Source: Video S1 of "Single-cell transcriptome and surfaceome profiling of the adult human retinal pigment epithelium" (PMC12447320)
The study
The authors profile gene expression and surface proteins in single RPE cells from adult human donor eyes and in cultured adult RPE cells, then use surface markers to sort groups of cells and compare their behaviour.

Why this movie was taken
It is an example of the cell tracking used to measure migration. RPE cells, native or cultured for 4 weeks, were sorted with magnetic beads for the surface markers ITGB3 or CSF1R; labelled and unlabelled cells were plated separately at about 10,000 per well in 12-well plates and filmed for 24 h at 37°C. Cells were segmented (pyclesperanto) and tracked (btrack). The frames show software output, not raw microscopy: filled coloured shapes on black appear to be segmented objects and lines their tracks. The meaning of the colours is not stated. Which sorted group or cell source is shown, the frame interval and the scale are not given; no clock or scale bar is visible.

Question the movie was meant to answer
How, and how far, do individual RPE cells move over time in culture, and do cells in the same field differ?

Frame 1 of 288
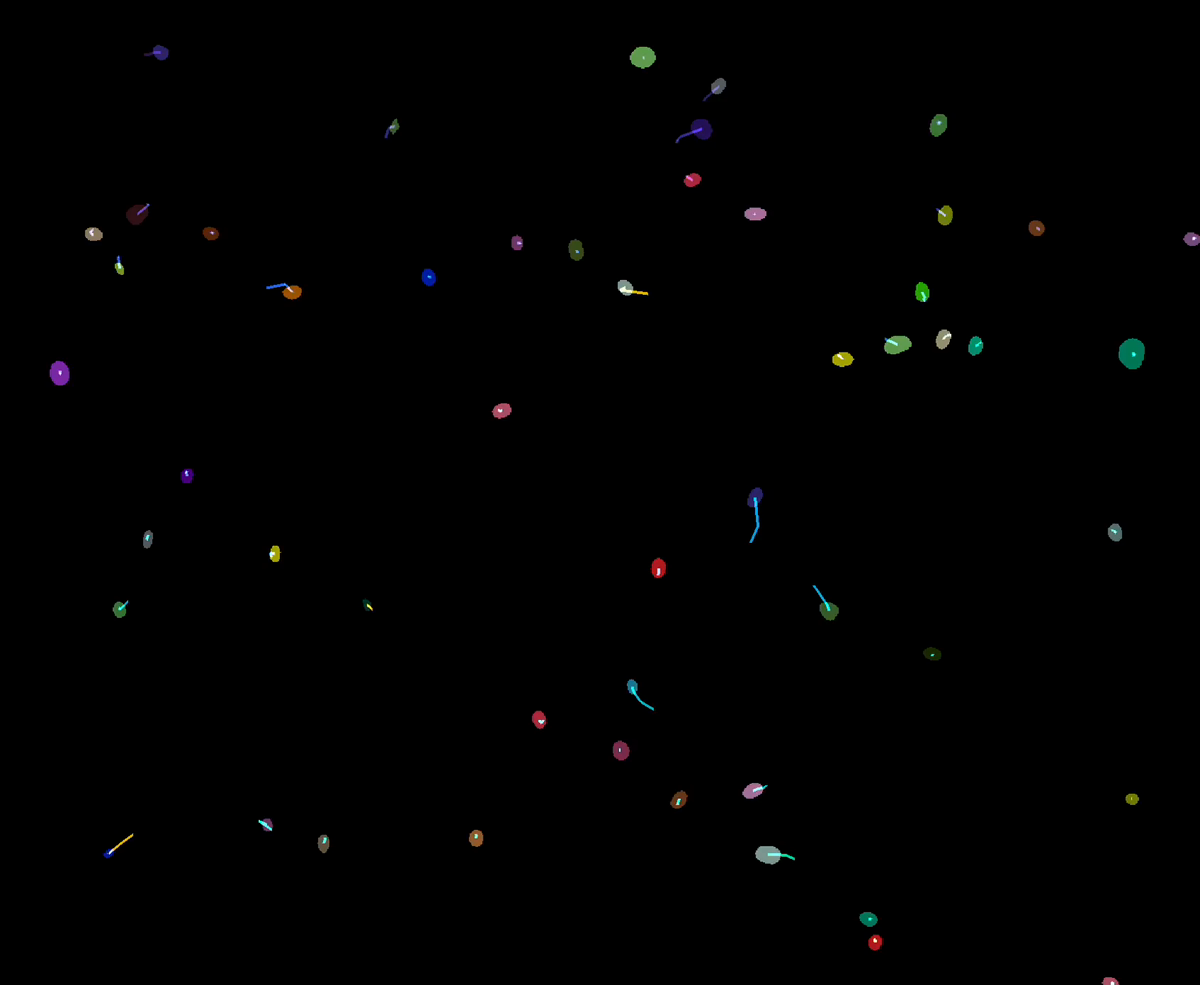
Adult RPE cells normally form a pigmented, non-dividing monolayer between the photoreceptors and the choroid. Tight and adherens junctions hold each cell to its neighbours while it recycles retinoids, engulfs shed outer segments and maintains the blood-retina barrier, so in the healthy eye it hardly moves. In other work, RPE cells that lose these contacts can flatten, polarise front to rear and crawl by actin protrusion, integrin adhesion and myosin contraction, as in wound repair or proliferative vitreoretinopathy. Here, cells sorted by ITGB3, an integrin subunit that binds matrix, or by CSF1R, a growth factor receptor, are plated sparsely to ask whether individuals differ in motility.

The cells now form no epithelium: about 50 compact, oval objects lie mostly isolated, typically some three body lengths from the nearest neighbour, so most have open substrate around them and probably little contact inhibition. The masks may cover only nuclei or cell bodies, so spread edges and protrusions cannot be judged. Motility already looks uneven, since many cells carry only a dot or short stub of track while a few carry tracks of one to nearly three body lengths, pointing in different directions with no shared heading. Because tracks are present in the first frame, they must include positions from other time points, and they cannot yet give speed or direction of travel.

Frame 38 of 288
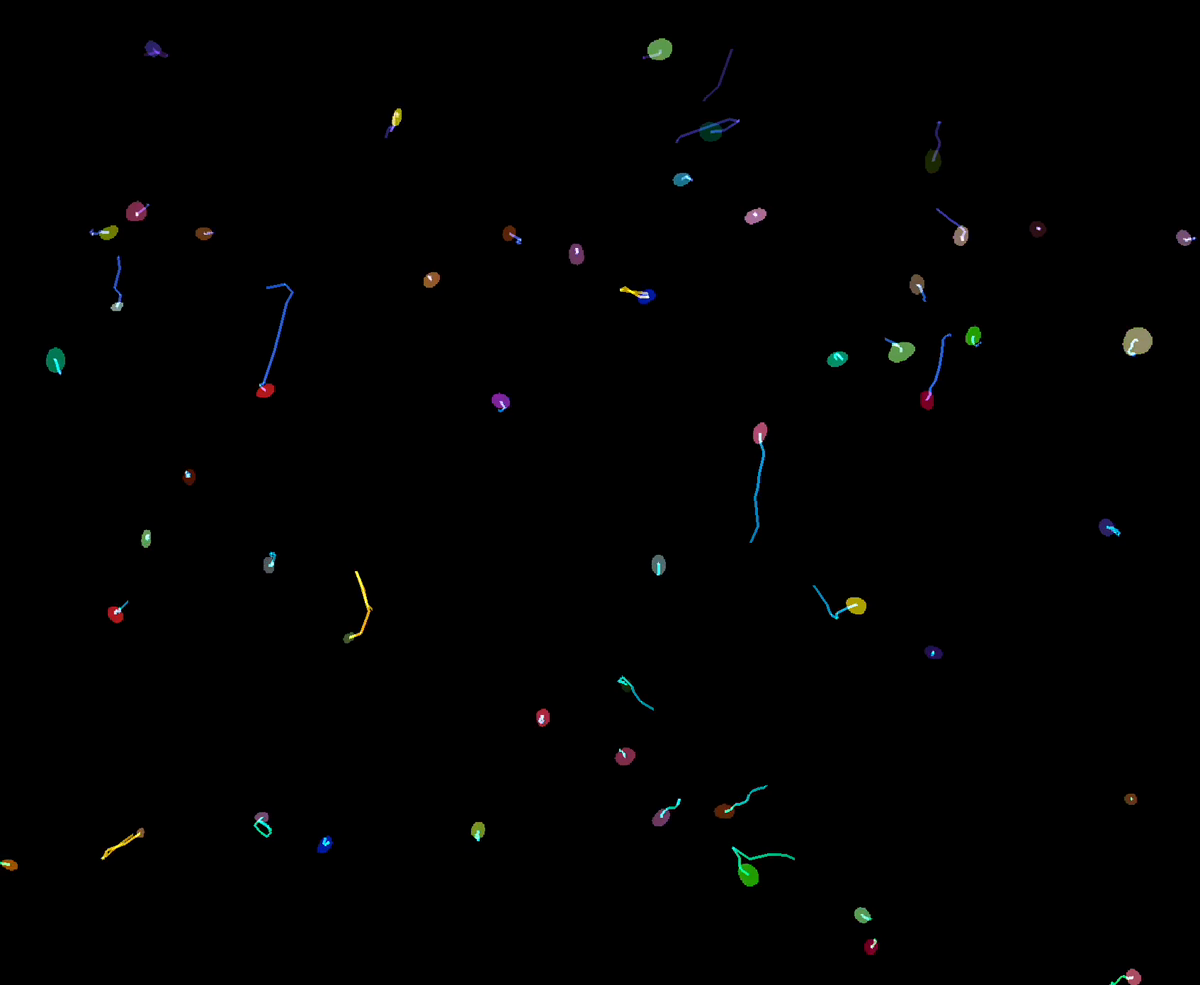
The RPE cells are migrating as individuals, and the differences between them are now measurable: a minority crawl several body lengths while many hardly leave their starting point. One cell near the centre keeps a nearly straight course through the interval, as if its front-rear polarity were stable. Two others run quickly early on, then slow sharply, so speed varies within a cell too.

Several cells instead turn or double back along their own path, mostly with no tracked neighbour close by. This suggests spontaneous loss and rebuilding of polarity, probably through competing Rac-driven protrusions and Rho-driven contraction, though unseen protrusions or matrix cues could also steer them. Near-stationary cells may adhere too firmly, or never polarise.

Existing tracks persist and lengthen behind moving cells, so they record past positions and do reveal direction, correcting my earlier caution. Fill colours change on the same cell and so do not mark sorted groups. One cell near the upper edge disappears after moving outward; exit, detachment or lost segmentation are all possible.

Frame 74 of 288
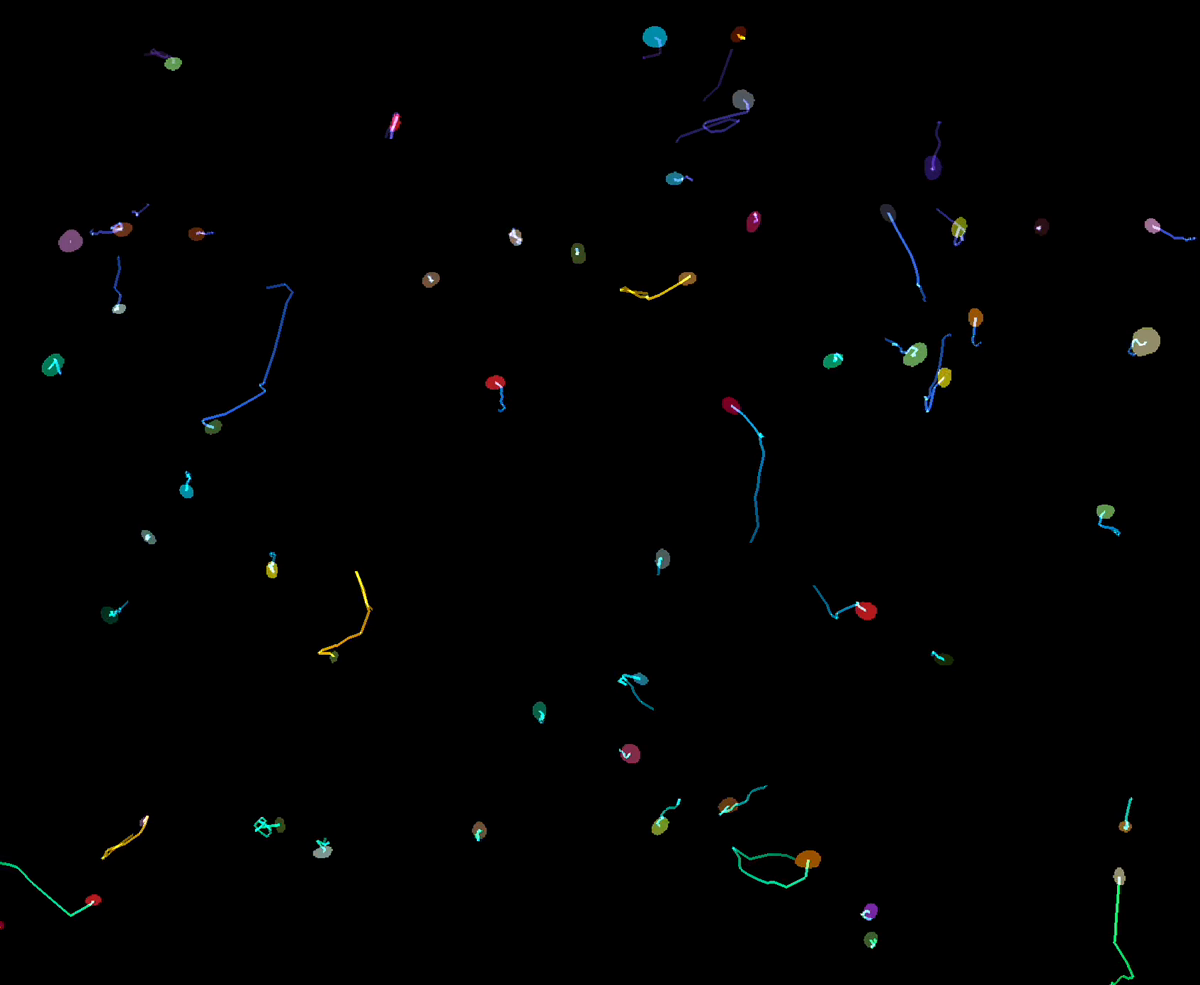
The RPE cells are switching between resting and running, so motility looks partly like a temporary state. One near-stationary cell barely moves for the first half of this interval, then bolts several body lengths, as does another that had stalled. Slow cells are therefore not all unable to polarise, as I suggested earlier. The straight-running central cell does the opposite: it stops, then sets off on a new heading, so its polarity was less durable than I thought. A pause before turning probably reflects collapse of one Rac-driven front and assembly of another.

Distance travelled also differs from displacement: one cell curves almost back to its track's start, and another retraces its path. Many cells still stay put, so lasting differences remain possible.

Two neighbours touch, their masks merge, then they separate, probably passing each other without cohering; one loses its track. A cell reappearing near the upper edge makes temporary exit or missed segmentation likelier for the earlier loss.

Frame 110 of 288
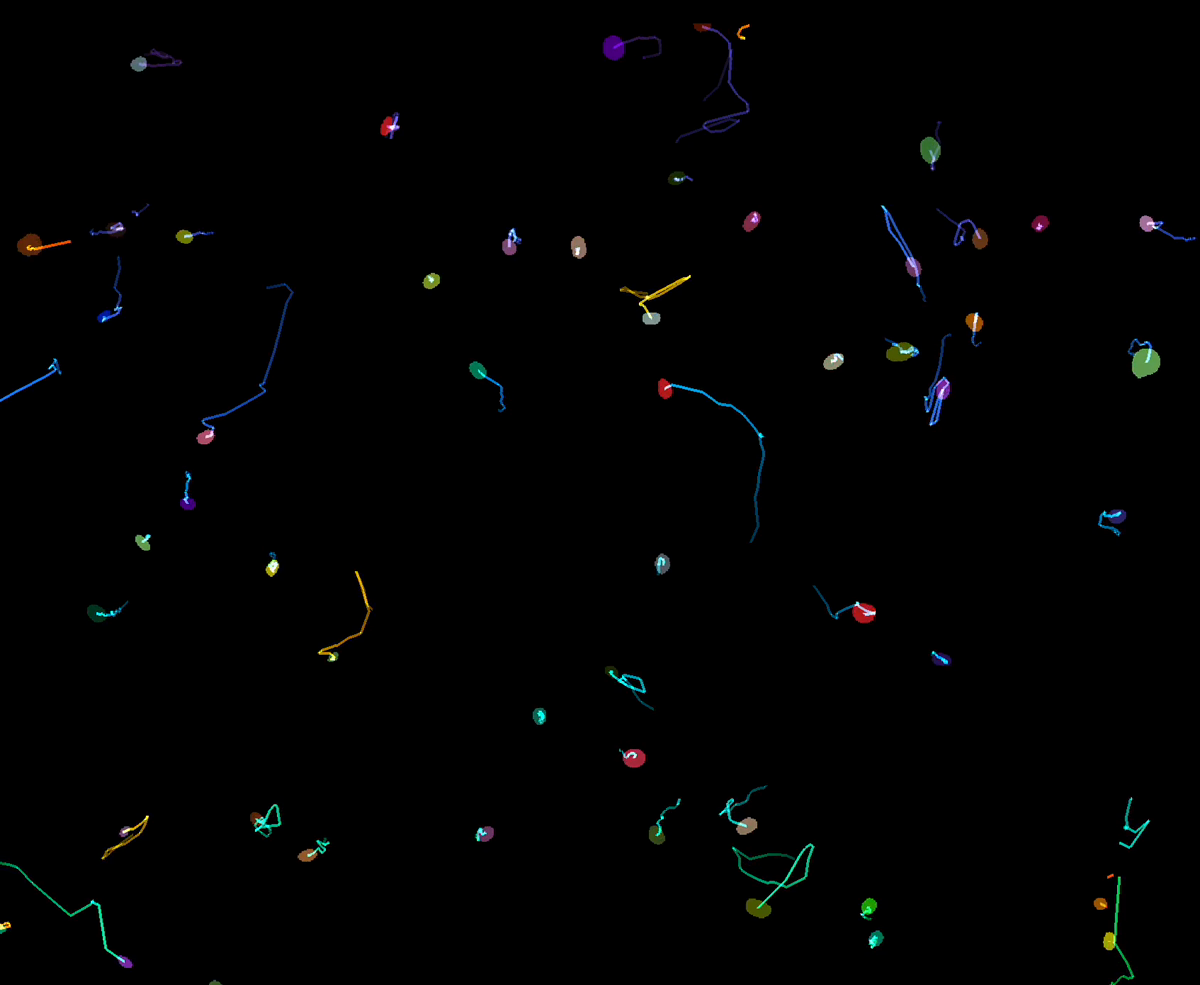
Several RPE cells are now reversing rather than just wandering. One runs back over its outbound path before turning aside, another rests at the far end of its track and then retreats alongside it, and a third shuttles back and forth repeatedly. The rear has probably become the new front, with Rac activity rebuilt at the opposite pole. In MDCK cells, deposited fibronectin and laminin footprints favour such returns (PMC8257581), but none are visible here. If the masks are nuclei, shuttling inside a long cell is also possible.

Rest-to-run switching continues: a long-resting cell near the left edge bolts out of view, and two others pause before running late in the interval. The central cell holds its new leftward course, so it rebuilt stable polarity after stopping. Many others still barely move, strengthening the case for lasting differences.

Near the lower right edge, a runner meets a small resting cell and their masks join and shift together. The masks then part, but the runner heads back the way it came and the formerly resting cell travels the same way about two body lengths behind. Contact may have tugged it along or triggered it to polarise and follow. Division is unlikely, since both were present beforehand.

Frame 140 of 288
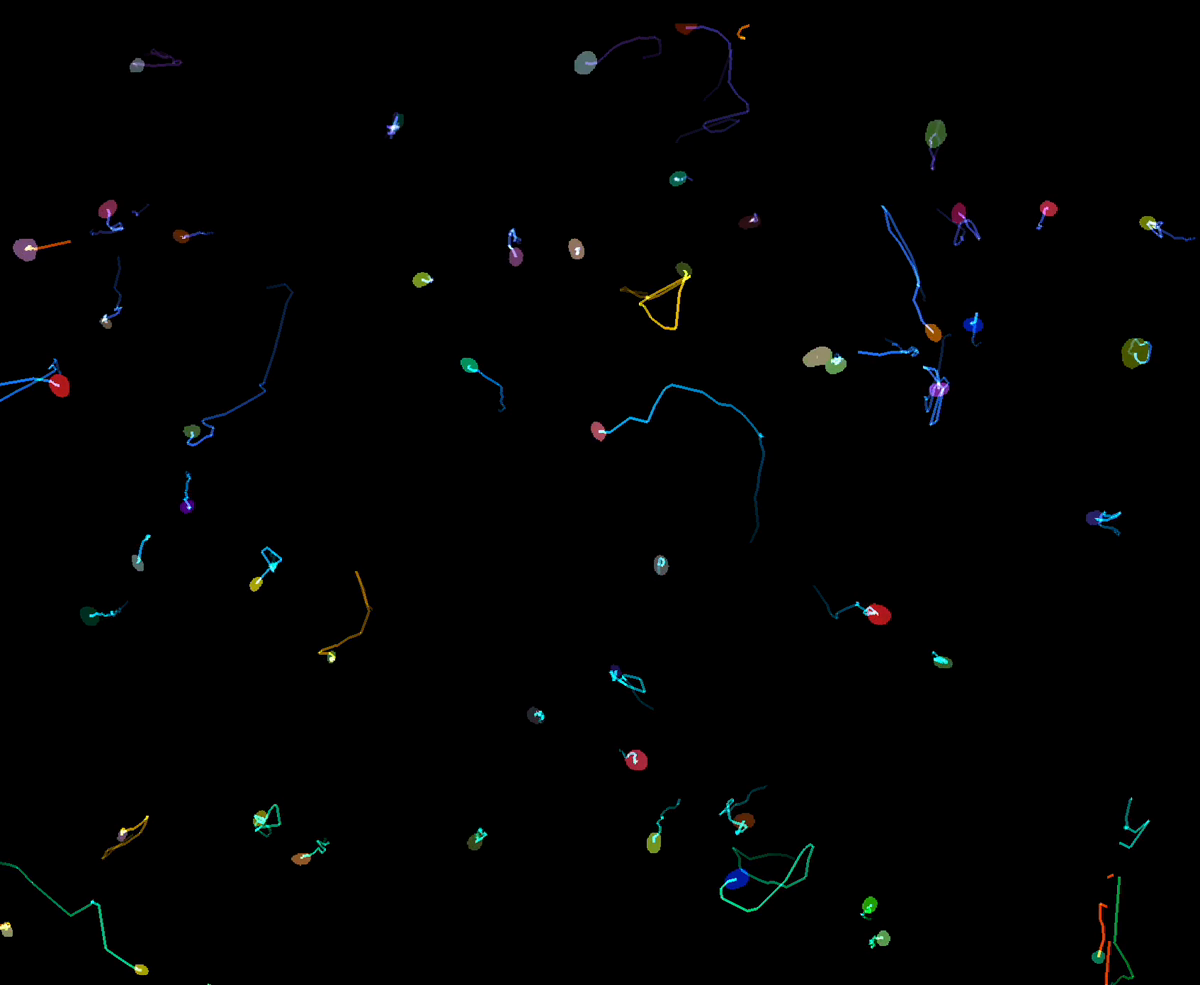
Contact does not stop a migrating RPE cell here. A larger cell right of centre runs leftward into a nearly stationary smaller neighbour, their masks merge, and the larger object then emerges on the far side, much as at the earlier meeting near the left edge. Judged by size, it probably crawled past rather than forming a stable junction. Its track stops as the masks meet, though, so an identity error is possible. If it did pass, contact inhibition of locomotion was weak or brief. Near the lower right edge, the small cell keeps following its partner toward the border, but more slowly.

The central cell keeps travelling, swerving downward and then back toward the left, so its polarity is steered without being lost. Other cells loop: one returns by a new route to the far end of an earlier excursion, so it need not retrace its own matrix footprint to get there. Another curves back toward its old loop near the lower edge. A cell enters where the runner left at the left edge, probably the same cell having reversed.

Many cells still barely move, so differences in net displacement persist despite rest-to-run switching.

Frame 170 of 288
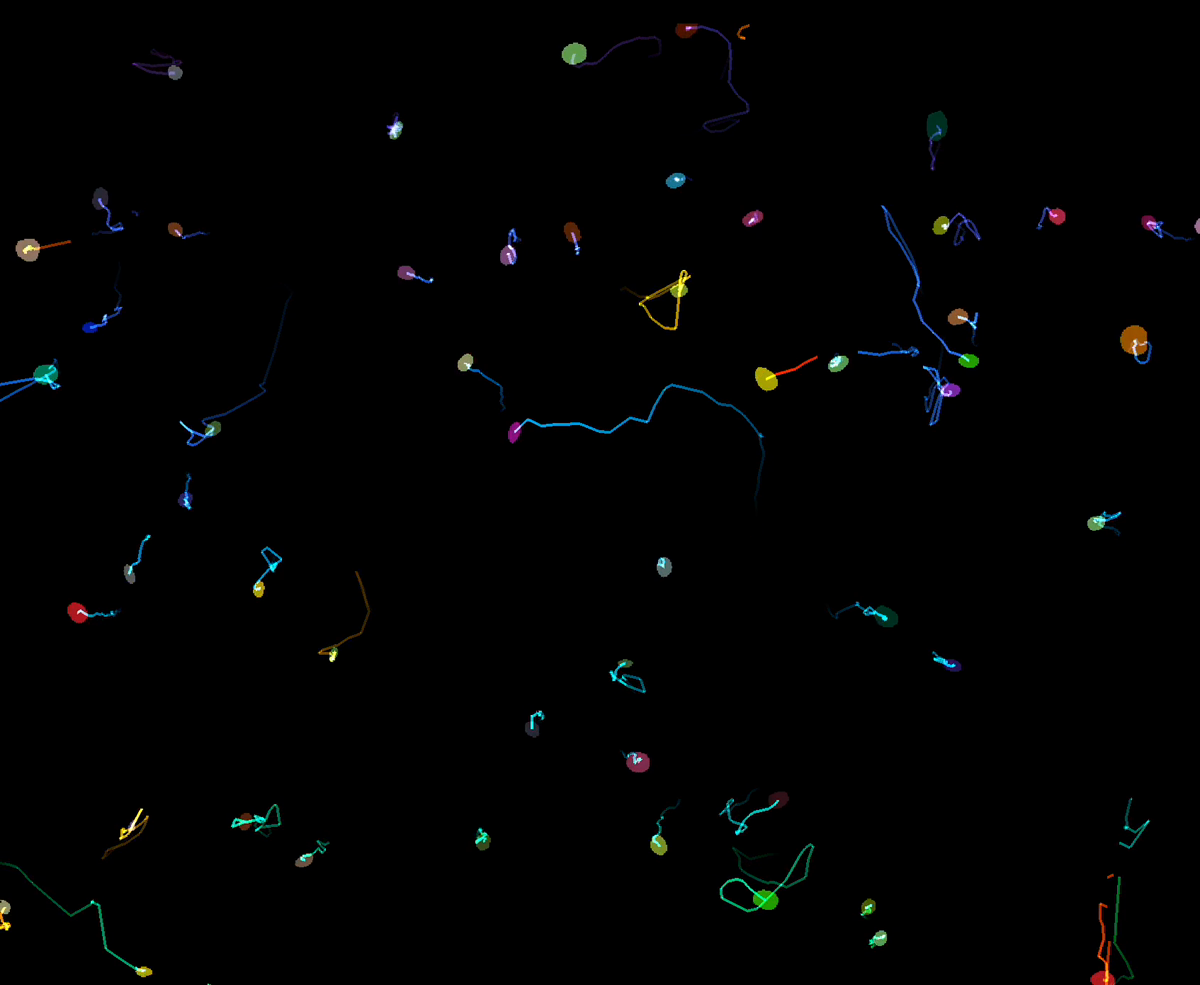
The RPE cell that crossed its neighbour now breaks free and keeps its leftward heading, which strengthens the reading that it crawled past. It stays elongated and slow beside the smaller cell, then rounds up as its centre jumps forward. That would fit a late rear release, with myosin contraction pulling a lingering adhesion loose, although the mask change itself could shift the centre. The neighbour stays put, so they formed no lasting junction. The migrating cell receives a new track here, so its full journey is undercounted.

The central cell remains the most persistent, adding about five body lengths without a pause, though its pace varies about twofold. The looping cell near the lower edge closes its circle by turning steadily rather than stopping to reverse, probably because its front is continually biased to one side. By contrast, the shuttling cell at right has almost stopped, so shuttling too can be a temporary state. Near the lower right edge, the follower catches up with its partner and their masks merge again, so that pair has stayed associated. Most others shift by only about a body length or less.

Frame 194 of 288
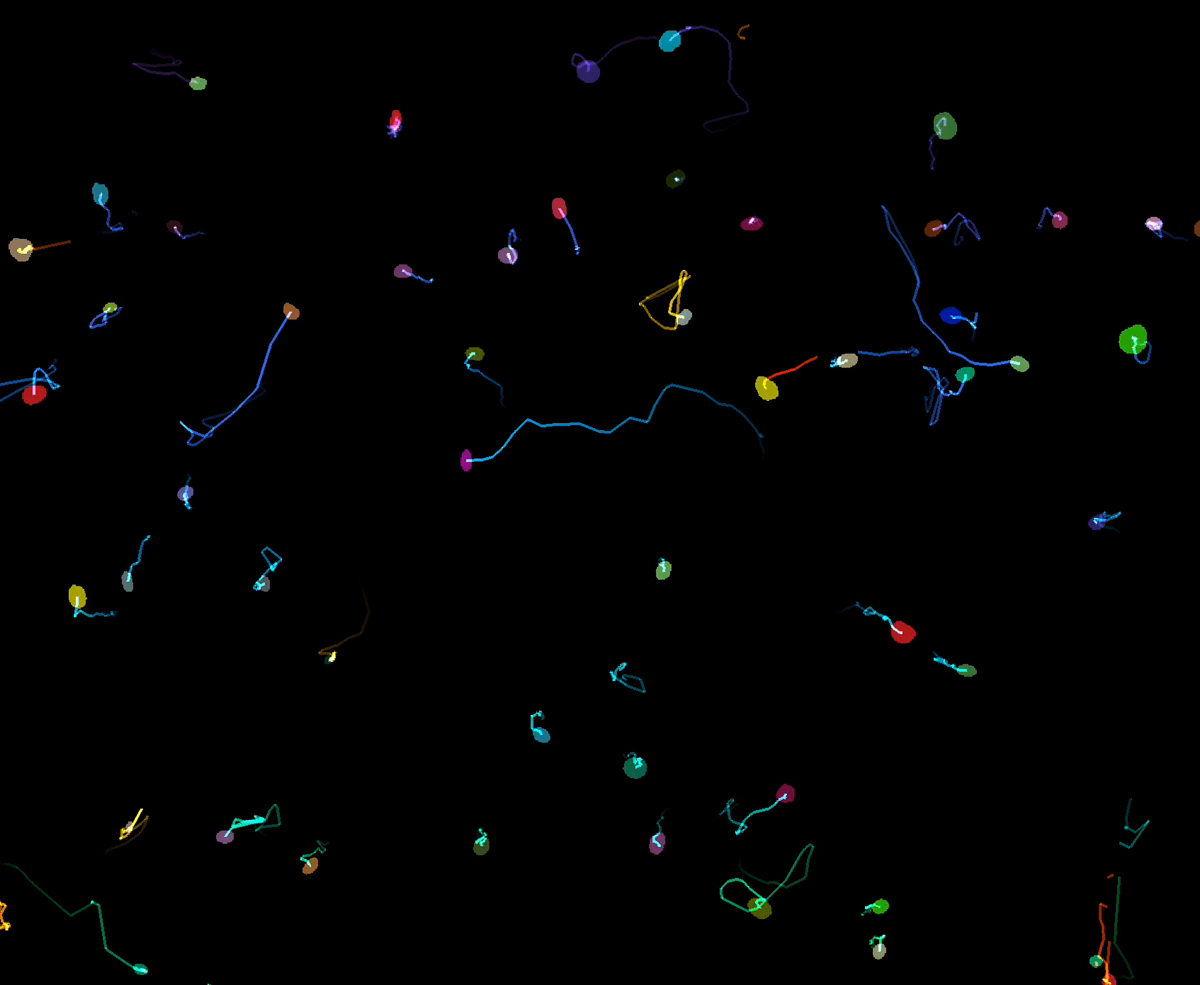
A resting RPE cell on the left has repolarised and runs back over its outbound path, ending near the faded start of its track. It covers about eight body lengths, up to 2.6 per recorded step, and stays within about a third of a body length of the outward route, ending with almost no net displacement. This close retracing is what a matrix footprint could produce: MDCK cells leave fibronectin and laminin that favour repolarising toward ground already visited (PMC8257581). Chance or a groove in the substrate could do the same, and no matrix is visible.

Other cells end their runs. The cell that crossed its neighbour nearly stalls after breaking free, and the lower looping cell rests once its circle closes. By contrast, the former shuttler creeps off its old axis, which argues against a nucleus simply sliding inside a fixed long cell. Just above it, another runner bends rightward without stopping.

The central cell still heads left, but a little more slowly. At the lower right edge one mask becomes two as the pair that had merged there separates again. Both cells were visible before merging, so this is not evidence of division.

